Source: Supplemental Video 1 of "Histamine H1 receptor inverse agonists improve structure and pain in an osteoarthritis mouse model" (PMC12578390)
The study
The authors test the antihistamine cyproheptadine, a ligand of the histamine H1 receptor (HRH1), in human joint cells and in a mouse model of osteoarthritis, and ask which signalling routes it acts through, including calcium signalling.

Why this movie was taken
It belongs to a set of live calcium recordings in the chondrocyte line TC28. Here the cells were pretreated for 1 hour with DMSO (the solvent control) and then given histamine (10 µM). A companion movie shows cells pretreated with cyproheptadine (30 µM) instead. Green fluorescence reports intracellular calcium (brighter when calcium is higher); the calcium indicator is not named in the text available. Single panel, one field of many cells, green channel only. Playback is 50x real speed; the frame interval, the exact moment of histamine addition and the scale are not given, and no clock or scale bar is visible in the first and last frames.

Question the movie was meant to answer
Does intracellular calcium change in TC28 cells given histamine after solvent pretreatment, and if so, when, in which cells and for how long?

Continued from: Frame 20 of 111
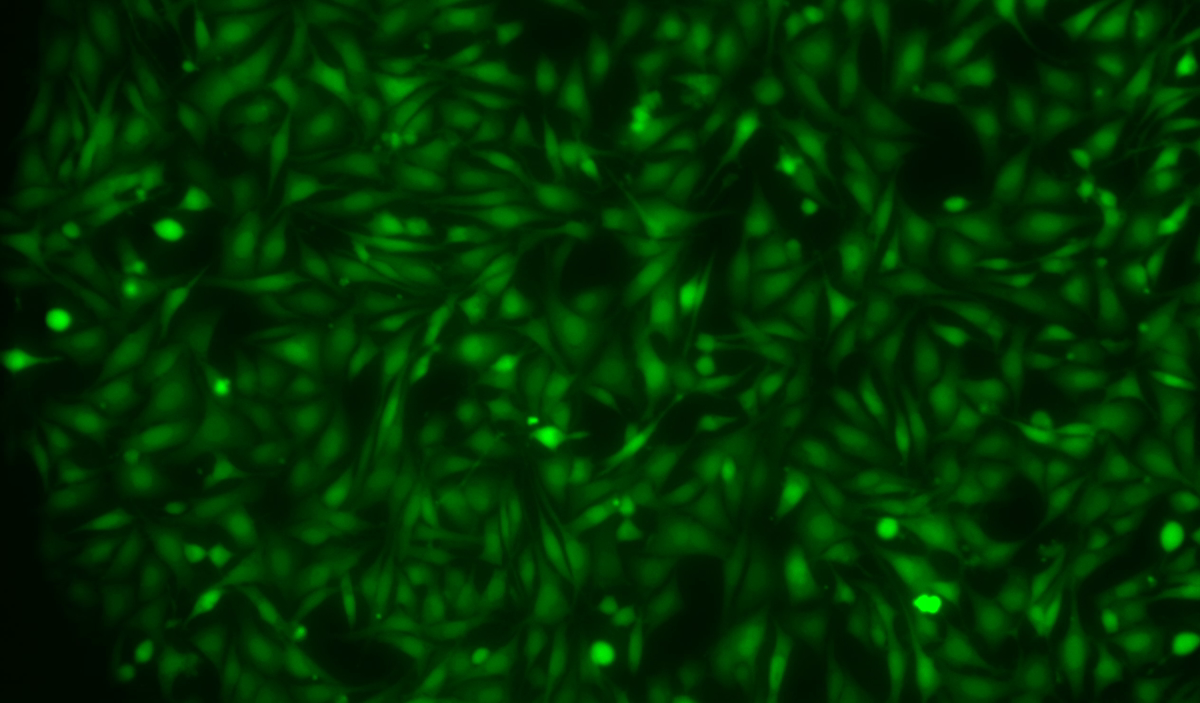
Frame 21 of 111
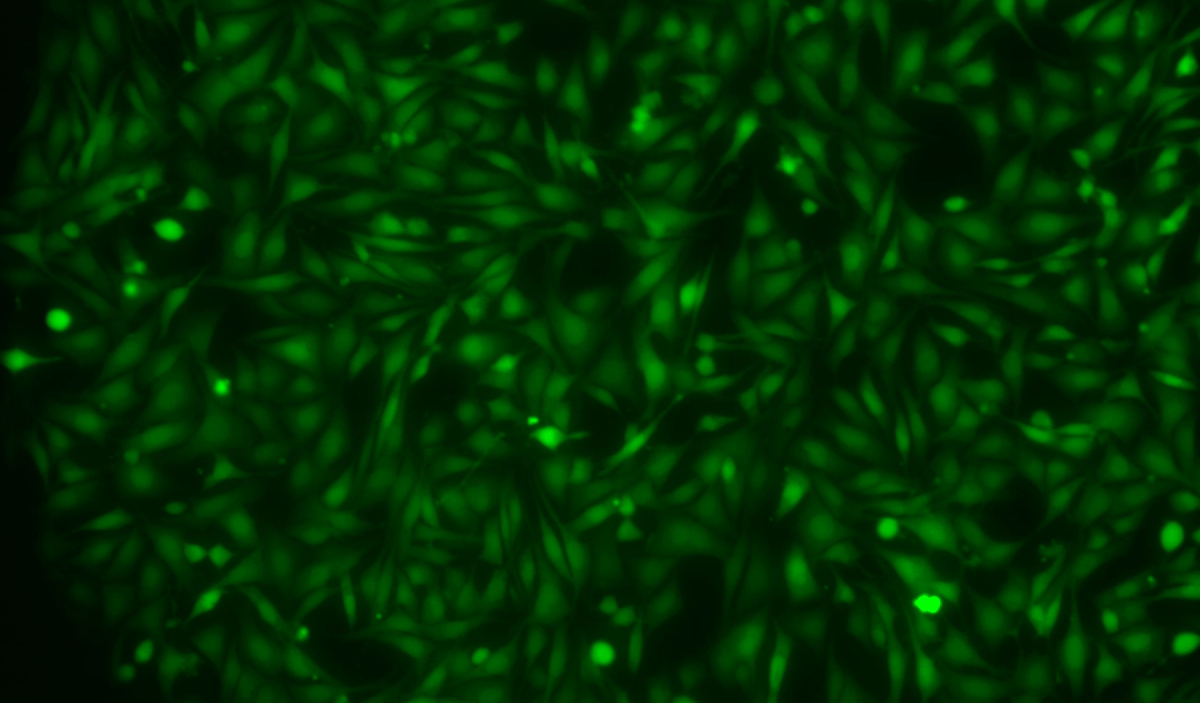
The chondrocytes go on clearing calcium together, and by now the typical cell has lost half of its peak rise, about seven frames after its own peak. Every measured spread cell dims in this interval, by a typical 8 to 9%. Falling to half takes several times longer than rising did, so residual IP3 signalling or entry from outside may still offset part of what the pumps remove.

The angular, very bright attached cell near the centre now fades in step with its neighbours. It had held a flat top for its first few frames only because part of it had reached the detector's ceiling. The small body beside it barely changes, and it was already bright before the response, so it says little about signalling.

The star-shaped cell right of the upper centre stops rising and holds its peak, about six frames after most of the layer peaked. Near the lower left, the loose body has almost stopped drifting.

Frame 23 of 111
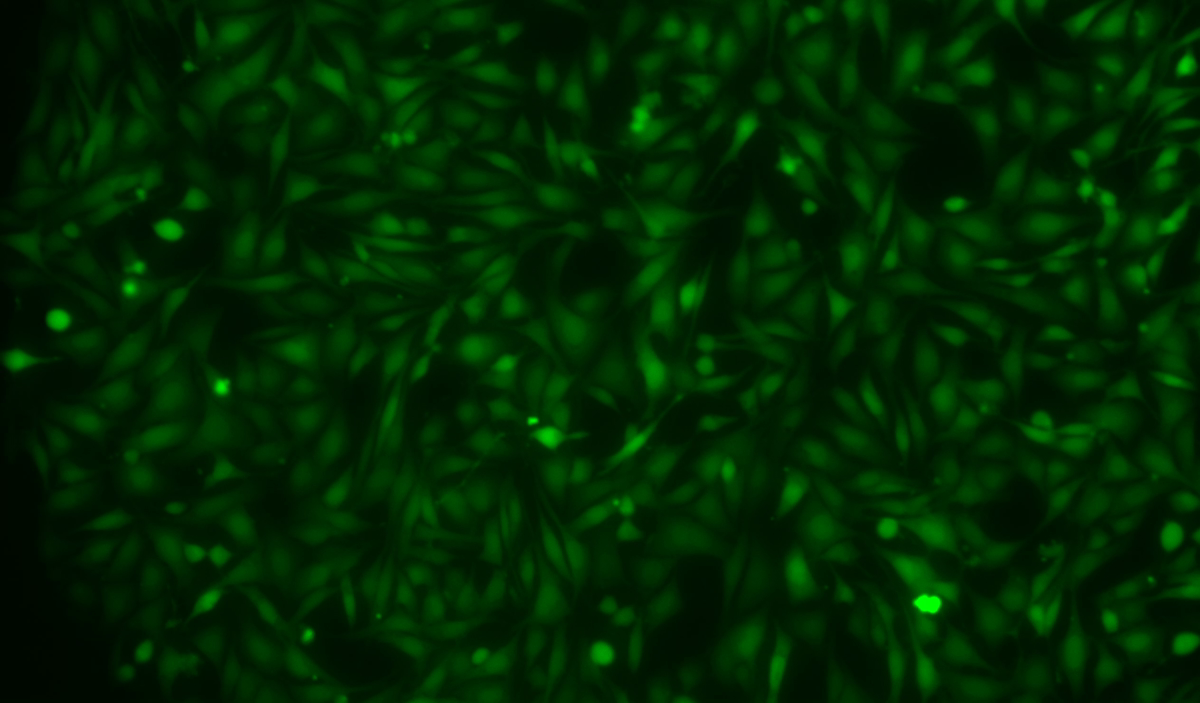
The chondrocytes keep clearing calcium together. Over these two intervals the spread cells lose about another 16% of their signal, leaving the typical cell with a little over a third of its peak rise. Pumps are clearly ahead of any residual IP3-driven release or entry from outside.

The angular bright cell near the centre falls by the same proportion as its neighbours, as do several rounded responders near the left edge and lower right, so cells that started brighter are not clearing calcium unusually slowly. The star-shaped cell right of the upper centre, the latest clear riser, has now passed its peak and is falling too, which makes its rise a complete, delayed transient.

The intensely bright loose cluster at lower right, already bright before the response, hardly changes, but much of it is at the detector's ceiling, so it cannot report calcium either way. Near the lower left, the loose body has drifted slightly farther, so it had not quite settled.

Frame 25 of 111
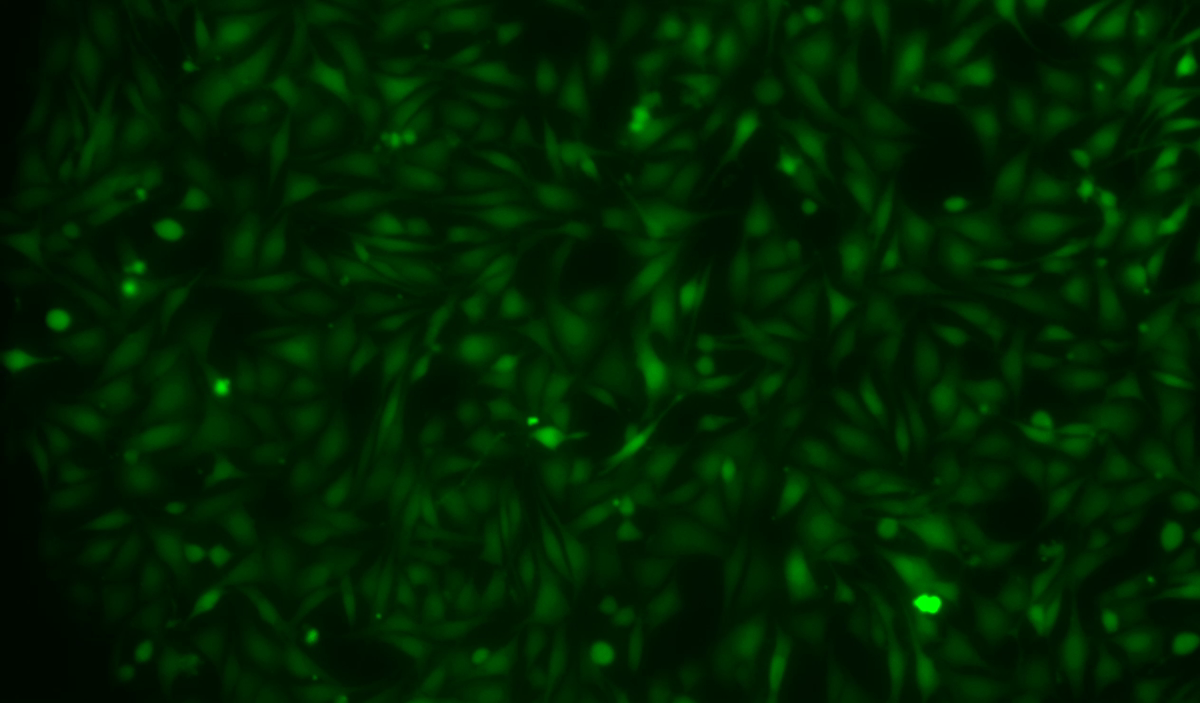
The chondrocytes continue to lower their calcium together. The spread cells lose about another 13% over these two intervals, so roughly three quarters of the typical cell's rise has gone, though most cells still look brighter than at rest. Removal continues to exceed any residual release or entry. No cell clearly fires again, and neighbours show no alternating rises and falls that would suggest oscillations.

Large rounded responders near the left edge and lower centre fade along with the spread cells. The two near the left edge lag a little, as expected for cells that peaked later, but they follow a broadly similar course despite their shape. The star-shaped late riser keeps falling as well. The intensely bright cluster at lower right stays almost unchanged because it is at the detector's ceiling, so its steadiness cannot be used to judge bleaching.

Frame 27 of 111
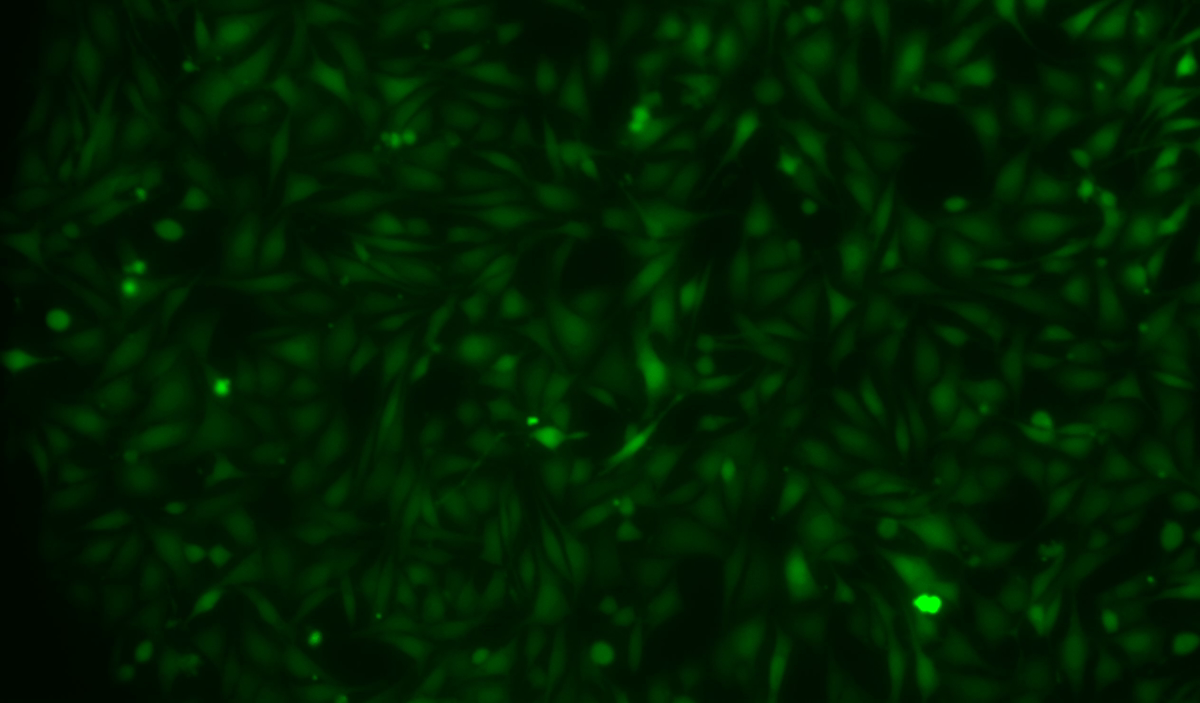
The chondrocytes keep drawing calcium down, and each step is now smaller than the last, with about a fifth of the typical rise left. Spread cells across the layer still dim together. On the left side, the large rounded responders and the cell with a single thin process at the edge fade along with their flat neighbours, so cells of quite different shape have reached a similar fraction of their rise. Most remain distinguishable from the dim resting state, and none clearly fires again. The slowing is what pumps would give as the calcium they act on runs down, with stores probably partly emptied and the receptor perhaps desensitising, as HRH1 does under continued histamine in other cells (PMC4092854).

A compact, intensely bright body among the left-hand cells loses much less signal than they do. It was already bright before the response and shifted with the flow at frame 12, so it is probably a loose or damaged cell and a poor guide to recovery. Near the lower left, the loose body creeps slightly farther, so some drift in the fluid persists.

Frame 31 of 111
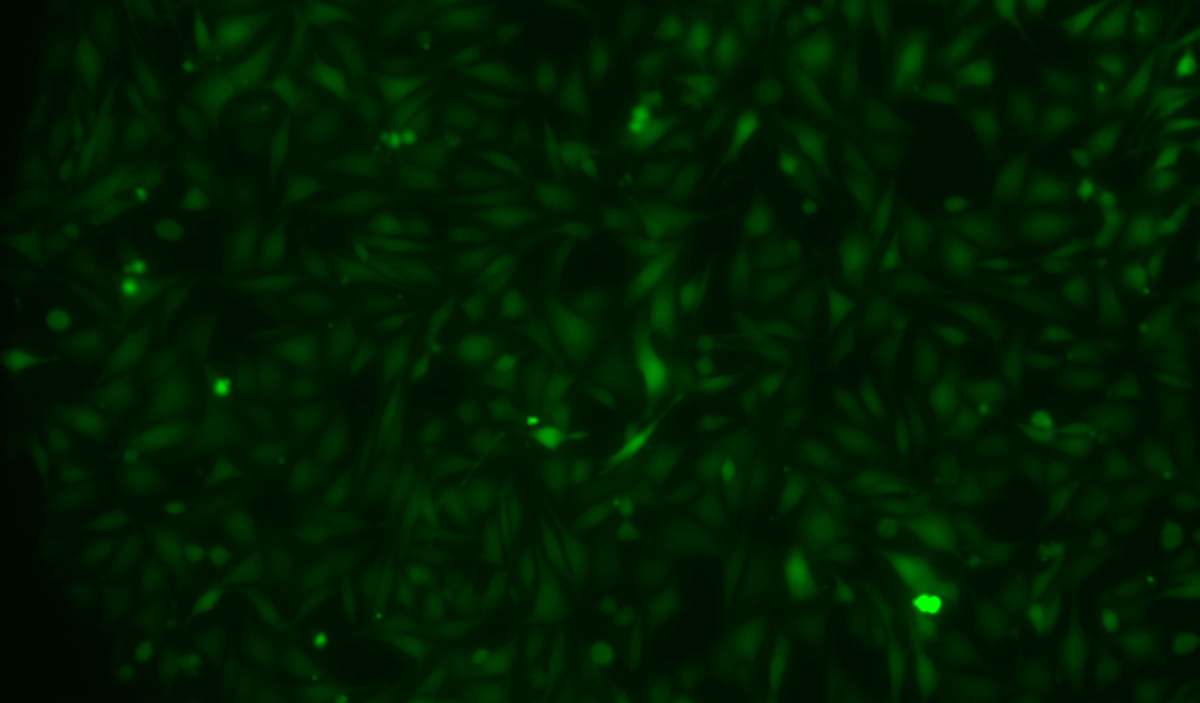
The chondrocytes have cleared about nine tenths of the shared rise, and their recoveries are now visibly diverging. Most spread cells dim slightly at each step across these four intervals. Two rounded responders near the left edge also approach their starting signal: the oval one now looks little brighter than the flat cells around it, and the isolated one, which fired late, has dropped clearly. A curved cell near the centre and the spindle cell just below it behave differently. They have stopped falling and hold roughly a third to a half of their rise.

Unequal losses like these point to real differences in calcium handling, because bleaching would dim all cells in proportion. The two plateau cells were only slightly brighter than average before the response, so a heavier indicator load or a high resting level does not explain them. Sustained calcium entry, continued IP3-driven release or weak extrusion could. In lung fibroblasts some cells likewise hold a calcium plateau after the histamine peak, sustained by store-operated entry (PMC9478493). A late start evidently does not guarantee a late recovery.

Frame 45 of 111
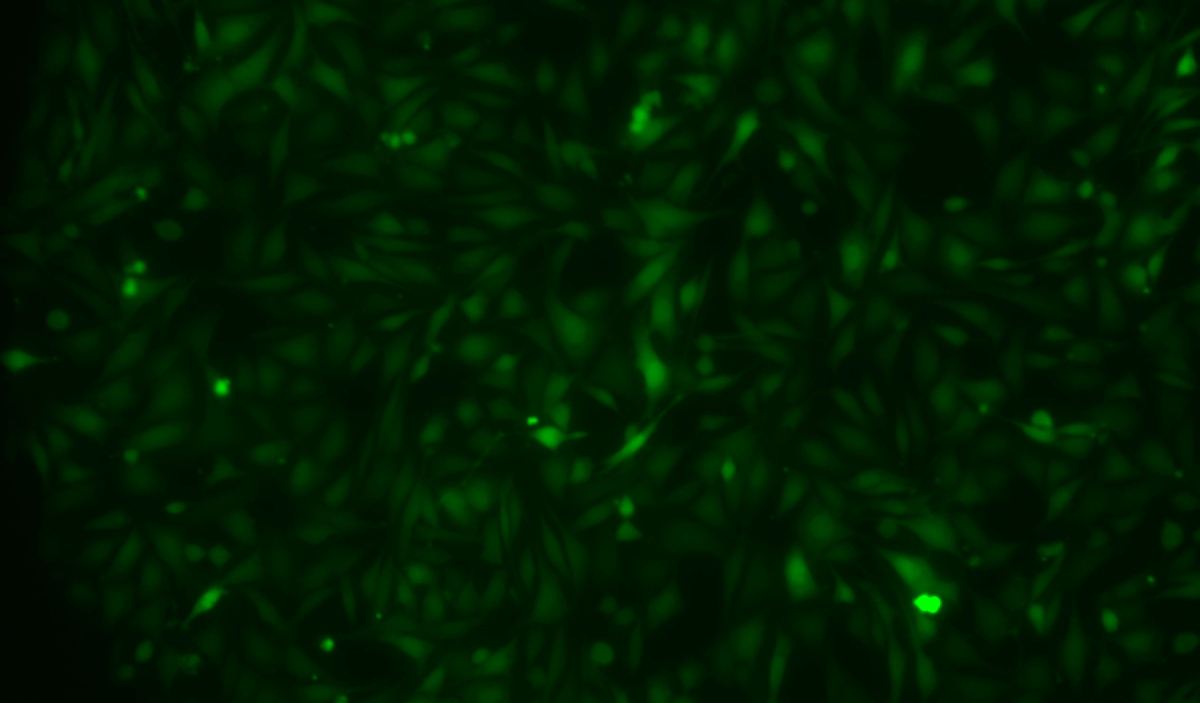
Many chondrocytes are now raising calcium again, the first convincing secondary activity since the shared peak. The layer as a whole stops falling at about frame 36 and then creeps upward, because roughly one cell in six brightens clearly between frames 31 and 45 while others stay flat or still drift down. A small group of neighbours left of the lower centre lifts from about frame 33 to a peak near frame 41 and holds part of that gain. A spindle cell near the lower left brightens steeply from about frame 38, and the cell with a single thin process at the left edge turns from falling to rising at about frame 36. A pair at lower centre has joined by frame 45. These cells stay in place, so drifting bodies do not explain the rises.

Persistent IP3 with partly refilled stores, or calcium entry, could drive this; in lung fibroblasts most cells oscillate after the histamine peak (PMC9478493). Some may be spontaneous, since scattered cells in the companion solvent-only recording also flicker. The grouped cells might be coupled, but most risers are scattered and asynchronous, favouring cell-by-cell control. One rise each does not yet establish oscillation. Meanwhile the isolated rounded responder near the left edge is back at its starting signal by about frame 41, so recovery has diverged further.

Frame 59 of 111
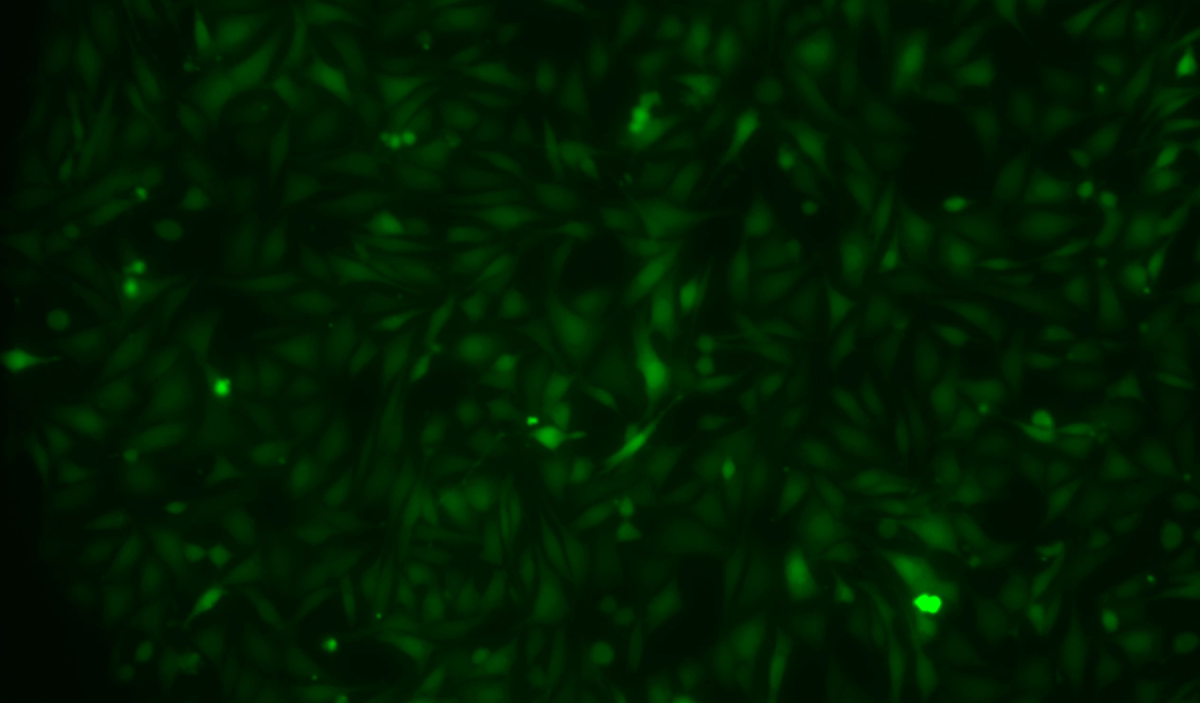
Calcium activity in the chondrocytes is now cell by cell: earlier secondary risers are falling back while different cells take their turn. The spindle cell near the lower left and the pair at lower centre, both raised at frame 45, have dimmed, so their second rises were transient. Meanwhile an oval cell just above the curved central one climbs to about frame 52 and then eases. A compact cell beside the large gap at upper right peaks near frame 52 and stays partly raised, and one left of the upper centre is still bright at frame 59. The cell with a single thin process at the left edge makes the slowest rise, climbing steadily through the whole interval to about half again its frame-36 level. These cells keep their positions and are widely separated, which argues against drift or a travelling wave.

Rise and fall at different times suggests that histamine is still driving some IP3 production, with partly refilled stores releasing again; pulses of calcium entry or spontaneous activity could look similar. One of the grouped cells left of the lower centre rises again near frame 52 after dipping, a small repeat, though not a regular rhythm. The population signal crests around frames 51 to 54 and is otherwise flat, so losses and new rises are nearly balanced.

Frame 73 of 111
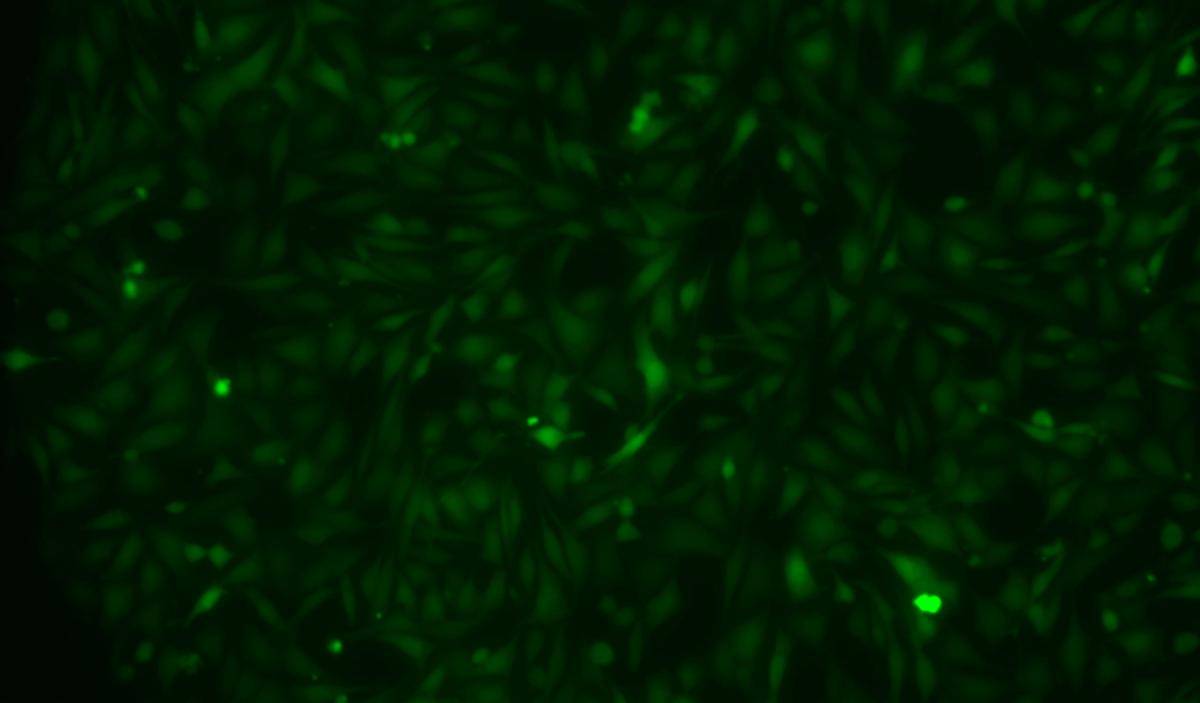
The chondrocytes are still in the cell-by-cell phase, but it is much quieter: recent secondary risers fall back while only a few others lift weakly. The compact cell beside the large gap at upper right and the one left of the upper centre, both raised at frame 59, have dimmed, and the oval cell above the curved central one has eased further. The cell with a single thin process at the left edge has turned too, losing about half of its slow second rise and more. Their rises were therefore transient, like the earlier ones. Meanwhile the right-hand member of a pair of small cells at lower left brightens modestly, and the spindle cell nearby makes a small further rise near frame 68, among neighbours that barely change.

This turnover suggests that some IP3-driven release or calcium entry persists, while pumps remove each small load. Fading stimulation, perhaps through receptor desensitisation, could explain the weaker activity. Most of the layer drifts down by only about 1%, no faster than in the companion recordings without a shared response, so calcium is near a new balance and slow bleaching could account for that slope. No cell shows regular repeated spikes.

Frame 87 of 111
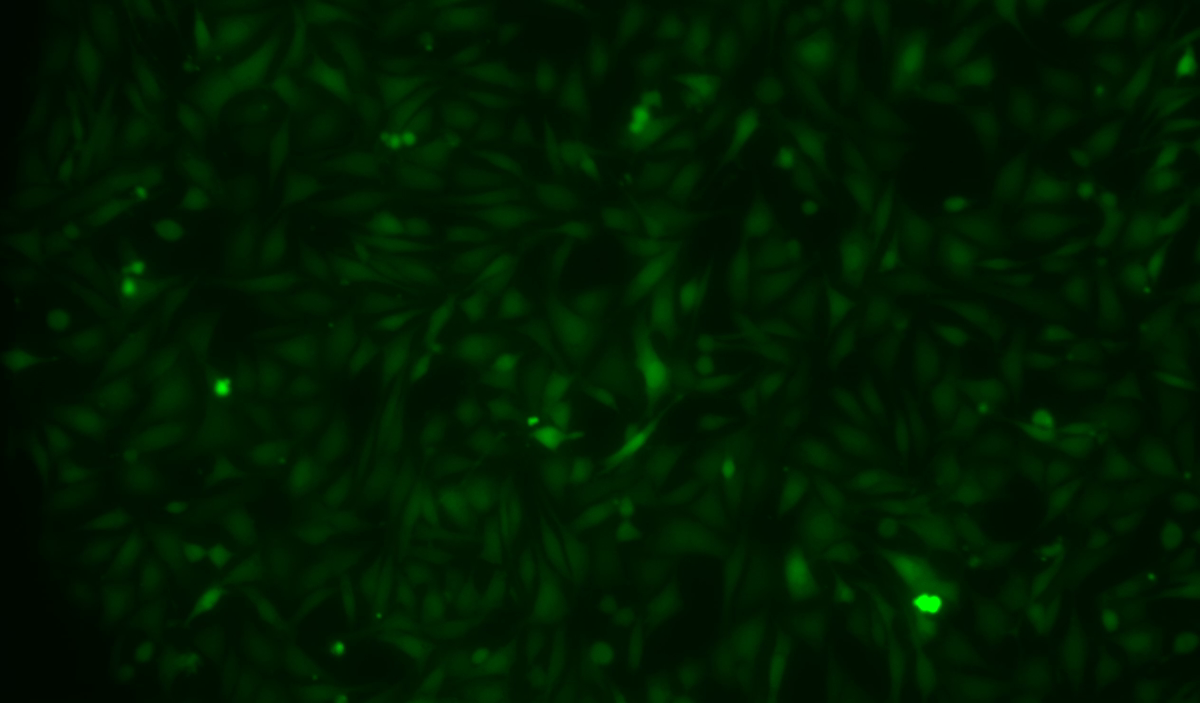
The chondrocytes have settled close to a steady calcium level, and secondary activity is sparse and weak. Across the layer most spread cells dim by less than 2%, the same slow loss seen in companion recordings without a shared response, so pumps are probably matching what little release or entry remains, as would happen if HRH1 desensitises or IP3 production falls. A handful of cells still make small rises near frames 80 to 84 and fall back by frame 87, among them the spindle cell near the lower left and a cell left of the upper centre. Activity has not stopped, and the spindle cell has now risen more than once since the shared peak, each time more weakly than its first second rise.

The clearest change is in the cell with a single thin process at the left edge: it loses most of its remaining signal while its neighbours barely shift. This is the falling side of the slow second rise that peaked near frame 59, so it is a calcium transient ending and needs no leakage of indicator to explain it.

The curved cell near the centre and the spindle cell below it drop by about 8%, more than their neighbours, but remain far above their starting signal. Their prolonged plateau is beginning to subside, which fits slowly fading entry or release better than a fixed difference in indicator.

